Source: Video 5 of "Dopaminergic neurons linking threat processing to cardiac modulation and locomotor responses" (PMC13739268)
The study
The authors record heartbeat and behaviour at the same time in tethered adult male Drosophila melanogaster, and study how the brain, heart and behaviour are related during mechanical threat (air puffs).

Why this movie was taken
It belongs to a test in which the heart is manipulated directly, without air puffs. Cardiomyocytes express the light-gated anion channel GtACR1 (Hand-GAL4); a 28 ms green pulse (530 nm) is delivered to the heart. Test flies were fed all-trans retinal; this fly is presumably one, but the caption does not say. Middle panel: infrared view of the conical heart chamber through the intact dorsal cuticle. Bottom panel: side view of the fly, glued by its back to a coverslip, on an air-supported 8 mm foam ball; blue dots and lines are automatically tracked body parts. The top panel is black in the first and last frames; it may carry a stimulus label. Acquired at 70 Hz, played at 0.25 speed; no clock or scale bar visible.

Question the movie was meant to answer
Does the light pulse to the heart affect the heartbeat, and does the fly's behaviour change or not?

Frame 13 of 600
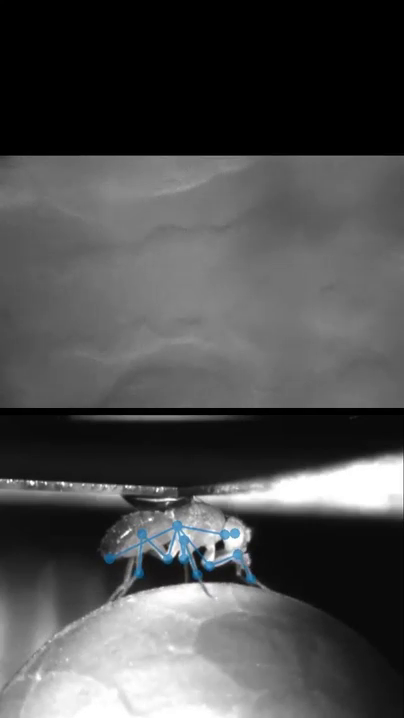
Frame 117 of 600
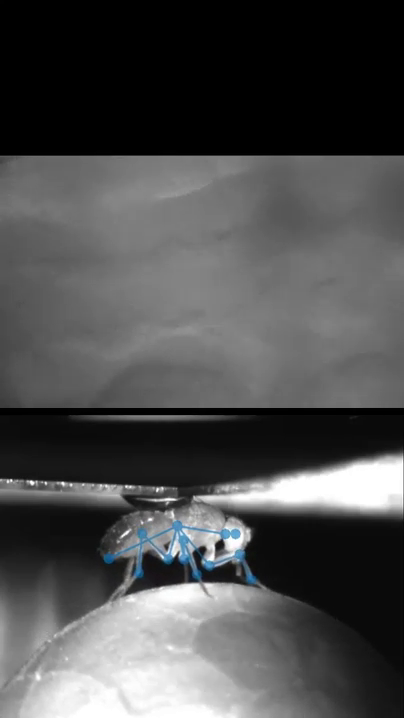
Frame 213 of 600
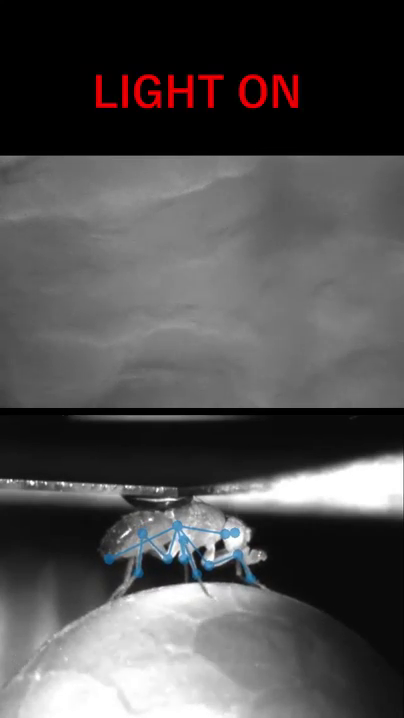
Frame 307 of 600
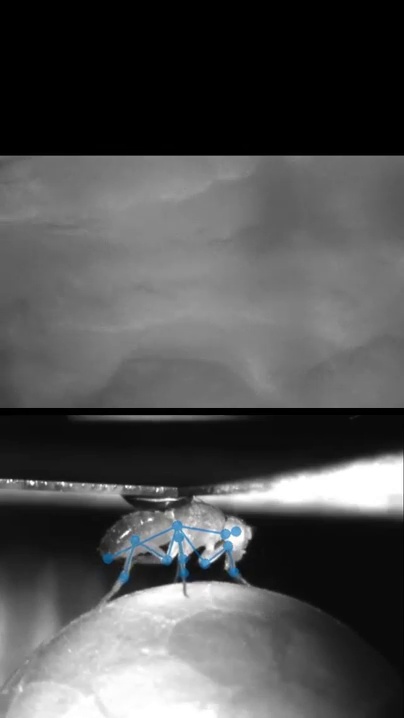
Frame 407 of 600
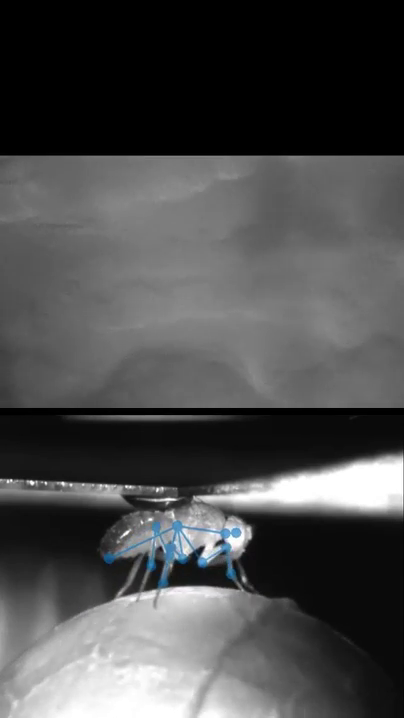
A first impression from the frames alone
The posture change begins at about the time of the first missed beat, not at the flash. Seen: nothing moves at the flash. From about frame 224 the proboscis withdraws and the planted feet slide rearward. Extrapolating the earlier 21 to 22 frame cycle from the last contraction puts the first missing beat near frame 220, so the movement starts a few tens of milliseconds after it and before the heart restarts. Inference: the fly could sense the absent pulse of pressure or abdominal stretch. A visual response to the flash with a latency of about 0.1 s, or chance, fits equally well in one trial.

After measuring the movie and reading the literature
Fly moves after flash; missed beat can't be separated
In one recording of one fly, about 0.1 s after a green flash that stops its heart, the fly starts to draw in its proboscis and then slides its feet back, but the flash landed just when the next heartbeat was due to start, so it cannot be told whether the light, the missing beat or chance caused the movement.

The tests that could decide the cause, a retinal-free fly and flashes at other beat phases, cannot be run: 0 of 4 other movies has them. What follows rests on one flash in one fly.

The posture change is real. With each image compared with its best match before the flash, no part of the fly moves at 213-219. Proboscis, head and abdomen leave their baseline range at 221 and are far outside it at 223; feet and ball follow by 226-228. This is slightly earlier than the reader's 224. One file frame is 8.33 ms, since a 70 Hz recording was slowed fourfold and padded with duplicates. The flash is visible on the ball at 209-213, so movement begins roughly 70-100 ms after it.

The next systolic peak was due at 219.6, confirming the reader's figure. But a peak ends a contraction. Its onset was due at 210.5 (range 209-212), during the flash. Counted from the missing peak, movement comes about 12 ms later, which I judge too soon for a reflex. Counted from the missing upstroke, the delay is about 90 ms, the same as from the light. In this trial the two clocks cannot be separated, so the title's contrast, missed beat rather than flash, fails.

Chance is a serious rival. Among 79 overlapping sham windows, about 11 independent, one pre-flash episode moved proboscis, abdomen and head together, at an unprompted proboscis extension. The heart view was also already shifting before the flash. Only the backward foot slide was new.

The light remains the best single guess, at about one half. It lights the fly's surroundings; visual signals reach fly interneurons within about 15 ms without any channel; and the authors report that retinal-unfed flies also walk modestly more after this pulse, leaving open whether the heart acts directly or amplifies a light response. Video 4 adds little: abdominal movement emerges 67-92 ms after red light and the legs follow later, with DA-WED neurons also activated. In favour of the heart, walking and heart-rate change correlate only in retinal-fed flies, but over seconds.

The nearest opened paper is the source itself, which reports the arrest, the walking and the light confound. It has no proboscis response, sub-second latency or beat phase in the passages read; figure images were unavailable, so plotted traces were not seen. What is left is a methods point: align movement to flash and to beat phase across the authors' existing trials, with and without retinal.

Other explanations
1. Chance or an already developing posture change, 0.28. For: joint proboscis, abdomen and head movement in about 1 of 11 pre-flash windows; heart view shifting from about frame 166; two unprompted proboscis transitions in 1.75 s. Against: the backward foot slide was not seen before; the hind leg passed threshold in only 1 of 79 sham windows.

2. Sensing of the missed beat, 0.13. For: movement begins before the heart restarts and about 10 file frames (roughly 90 ms) after contraction was due. Against: relative to the missing systolic PEAK the lag is 1-2 file frames (about 12 ms, under one acquired frame), which I judge too short for a reflex. The fly would have to detect the missing upstroke, and that coincides with the flash within one acquired frame. Alignment of the two panels is uncertain by about that much.

3. GtACR1 acting in Hand-GAL4 cells outside the heart, or heating, 0.07. Untested.

4. Imaging or encoding artefact, 0.02. Duplicates and the 12-frame oscillation are present throughout; the posture shift persists and is visible by eye.

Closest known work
Nearest: PMC13739268 (opened, the source). Same manipulation, diastolic arrest, group walking increase and stated light confound. Left as new: only the 70-100 ms posture change in one fly and the coincidence of this flash with the due contraction onset.
PMC5653863 (opened): GtACR1 in fly visual neurons hyperpolarises in 2-3 ms, while the light also evokes visual responses at about 15 ms in flies without the channel. Same confound; electrophysiology, not heart or posture.
PMC6789470 (opened, passages): GtACRs in larval hearts; low light raises heart rate and light depolarises heart cells. Differs from adult diastolic arrest; no behaviour in the passages read.
PMC9995271 (abstract only): optical pacing of mouse heart and anxiety; tachycardia.
PMC7324573 (abstract only): red-light control of the fly heart, including arrest; no behaviour in the abstract.
PMC2932686 (abstract only): fly heart pauses under mechanical stress; the reverse direction.

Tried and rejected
My earlier statement that joint movement of proboscis, abdomen and head was not seen before the flash: wrong, the sham test found one such episode. My earlier Video 4 latency of about 60 ms: too firm, and partly a brightness effect. Mean heart-window brightness as a beat signal: dominated by the 12-frame oscillation, replaced by PCA and wall tracking. Fixed lag-of-seven difference for onset: compares frame 223 with the flash frame, replaced by best-match differencing. The impression that the heart stopped before the flash: not supported, as the wall kept relaxing smoothly and contraction was due only at 210.5. Videos 1-3 as controls: air puffs. Five literature searches on cardiac optogenetics and behaviour, light-evoked movement, heart-proboscis coupling and interoception gave no closer paper.

